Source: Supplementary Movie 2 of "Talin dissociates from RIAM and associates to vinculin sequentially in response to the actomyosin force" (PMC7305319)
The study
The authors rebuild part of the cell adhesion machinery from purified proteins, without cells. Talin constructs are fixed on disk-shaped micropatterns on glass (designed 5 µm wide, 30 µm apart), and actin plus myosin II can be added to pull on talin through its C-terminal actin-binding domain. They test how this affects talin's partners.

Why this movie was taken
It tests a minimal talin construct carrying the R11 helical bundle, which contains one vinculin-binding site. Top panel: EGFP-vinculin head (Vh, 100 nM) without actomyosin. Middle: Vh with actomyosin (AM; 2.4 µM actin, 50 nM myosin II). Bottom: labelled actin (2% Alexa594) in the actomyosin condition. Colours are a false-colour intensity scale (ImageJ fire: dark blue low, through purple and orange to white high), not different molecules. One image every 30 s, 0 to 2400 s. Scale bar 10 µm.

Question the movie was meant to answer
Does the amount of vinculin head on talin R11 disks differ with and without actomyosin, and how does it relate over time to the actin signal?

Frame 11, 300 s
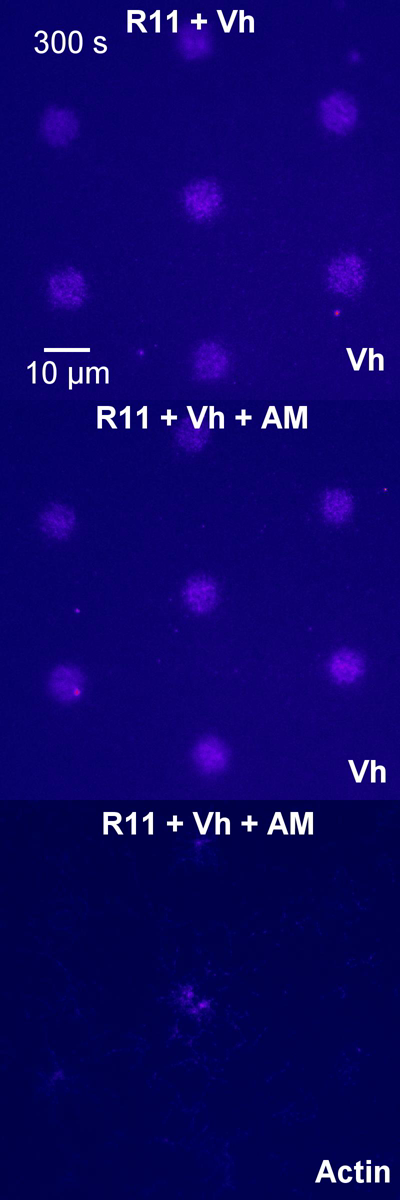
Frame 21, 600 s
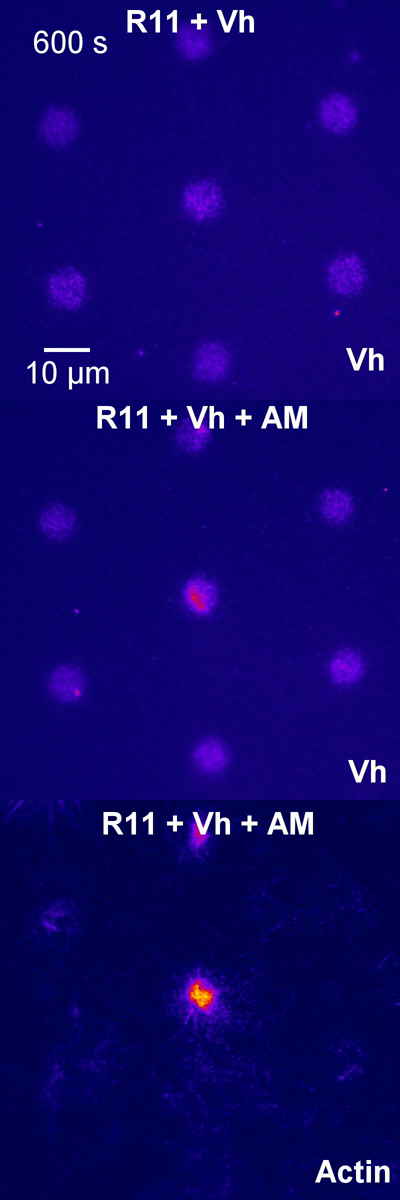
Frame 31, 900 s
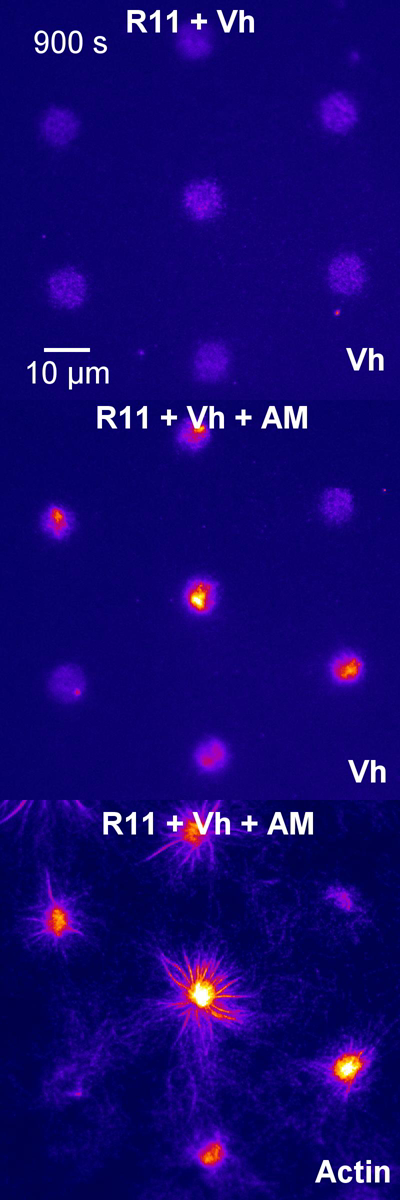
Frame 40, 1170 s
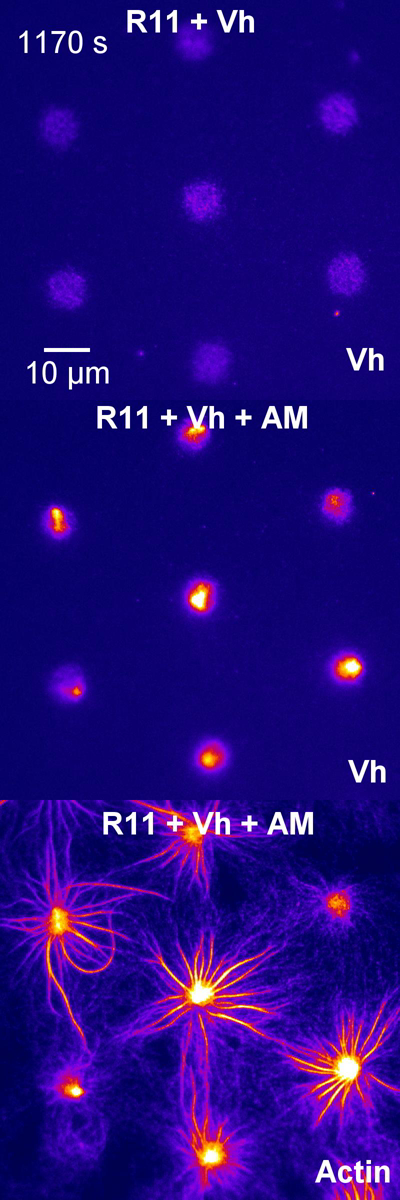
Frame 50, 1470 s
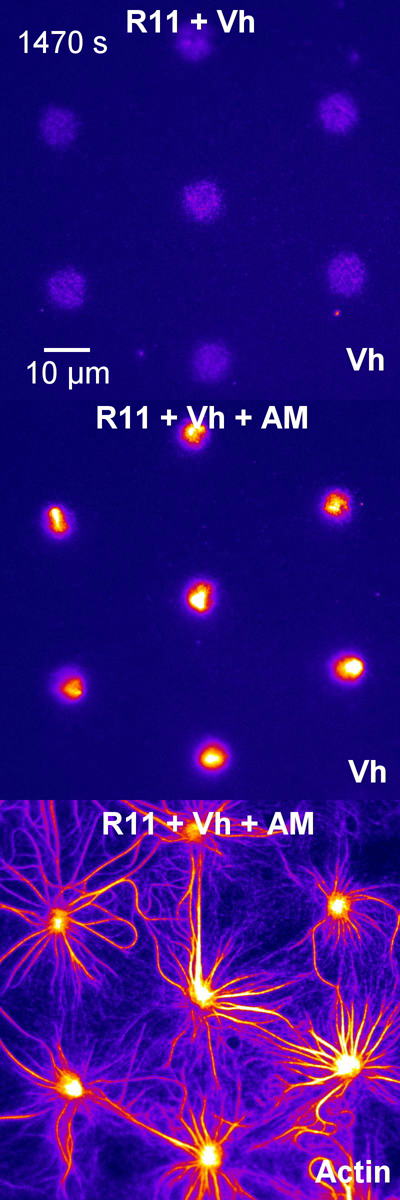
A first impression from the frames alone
Vh rises under compact actin cores before long cables or inter-disk bridges form. Seen: Vh on the central disk is already climbing at 540-600 s, when its actin is a compact core with short spikes and long arms are not yet present. The upper-right disk gains Vh from about 990 s with a rounded core and only fine fringes. Later bridges straighten and fail without a matching Vh step, and no Vh ring marks the disk edge where arms leave. Inference: short-range contraction within the core, rather than tension carried between disks by the conspicuous cables, may open most R11. Early opening could also need only dense filament binding.

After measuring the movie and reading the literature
Vinculin head gathers before actin cables join disks
On 6 of 6 measured talin R11 disks the vinculin fragment had risen 2.6- to 5.6-fold before the first detected actin bridge to another disk, but much of the gain came later, the cause was not tested, and the authors already reported for a sister construct that actin bundles are not needed.

Talin fixed on glass exposes a hidden vinculin site when actin and myosin pull on its tail. Do the striking cables joining disks do that pulling, or is the small actin network on each disk enough to begin? R11 without myosin, isolated disks, cut bridges and labelled myosin are the decisive tests, and none is in these movies. The timing is seen; the cause is inferred.

On 6 of 6 disks in one field, vinculin head (Vh) had reached 2.6 to 5.6 times baseline before the first detected bridge. Against long arms the answer depends on how faint a fibre counts. At a standard threshold Vh comes first on 6 of 6, with 30-62% of its gain already made. Across eight detection settings it always leads on 4 of 6. One disk ties at one setting, and on the upper-right disk arms come first at the most sensitive near setting. The central disk does show Vh rising under a compact core with short fuzz. The upper-right disk does not separate the cases: its Vh speeds up at 1110 s, just as fine radial fibres emerge.

The order repeats in the three other movies where it can be tested, on 20 of 21 disks at one threshold. R7-R8 disks carry actin cores without a large gain, although Vh peaks transiently at up to 1.6 times baseline. The first small rise in R11 is therefore not specific; the later 3- to 5-fold rise before arms is.

The first reader's 'most R11' is not supported: 24-77% of the gain follows the first bridge, and two disks gain fastest after bridging. Bridge gain or loss brings no large step in Vh. A step of one unit per frame per bridge would have been seen, but one of two tests shows a small relative rise, so a weak bridge effect remains possible. No fall at bridge loss is expected anyway, because Vh leaves talin slowly.

The favoured reading is myosin pulling through actin on and near each disk. The early Vh rate follows the amount of actin, which would also fit binding without force. The paper argues against that for R1-R2-R3, where short capped filaments recruit Vh only with myosin, but shows no such control for R11. It plots actin before Vh on R11. PMC12757075, with myosin labelled, reports contracting actin foci triggering vinculin-head recruitment on alpha-catenin.

The principle is known. What is left is a per-disk order for R11 and a loose upper bound on what bridges add.

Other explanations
1. Dense filament binding without motor force: about 10%. For: rate follows actin amount. Against: actin-only control for R1-R2-R3, R7-R8. Untested in R11.

2. Pull through thin or unlabelled filaments that already extend beyond the core: about 35%, and overlapping with the best explanation. For: 2% labelled actin, arm times shifting by up to several hundred seconds with threshold, UR. Against: C, TL and R lead 10 um arms by 120-240 s at the most sensitive threshold, though only by 60-120 s on the 6.5 um ring.

3. Bridges do most of the opening: about 10% for onset, open for later gain. For: B and BL peak rates at 1290 and 1680 s, a small relative rate rise at bridge increases in one of two tests. Against: 6/6 disks rise before the first detected bridge; average extra rate below about 1 unit/frame. The missing Vh fall after bridge loss is uninformative, since Vh leaves talin slowly.

4. Bleed-through, crowding, clipping or compaction as the main cause: under 5%; it could contribute to the earliest 1.5x rise, as R7-R8 peaks at 1.6x. Vh summed to 28 px rises 4.5-6-fold.

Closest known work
PMC7305319 (source, opened): same assay; Vh gain needs myosin, not bundles, for R1-R2-R3 (endpoint); actin precedes Vh on R11. Differs: no R11 no-bundle control, no order against arms or bridges.

PMC12757075 (opened by passages), the nearest outside paper: contraction of actin foci 'where myosins converge to form patches, triggering Vh-eGFP recruitment' on alpha-catenin patterns, with labelled myosin. Same principle, stronger evidence; differs in the protein and in not addressing bridges in the passages read.

Left as new: a per-disk order for talin R11 (6 disks) and an upper bound on the bridge effect.

Not opened, abstracts only: PMC11532549 (talin-vinculin and actin assembly), PMC7039207 and PMC7384861 (force-independent talin-vinculin binding). The earlier full-length talin paper, ref 21, was not found in the open collection.

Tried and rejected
Radial fibre order as driver of Vh rate: no partial relation. Large Vh step at bridge gain or loss: not seen, injected steps of 1 recovered; a small step is not rejected. Vh fall after actin loss: none, uninformative. Vh edge ring in R11: none; rings in R1-R2-R3 follow actin rings. Bleed-through or crowding as main cause: rejected by R7-R8, not for the first 1.5x. Peaks under panel words and arm times of 0 s were discarded as label artefacts; the half-hidden top disk was left out. Not done: bridge-threshold variation, arm-threshold variation in other movies, flow measurement.

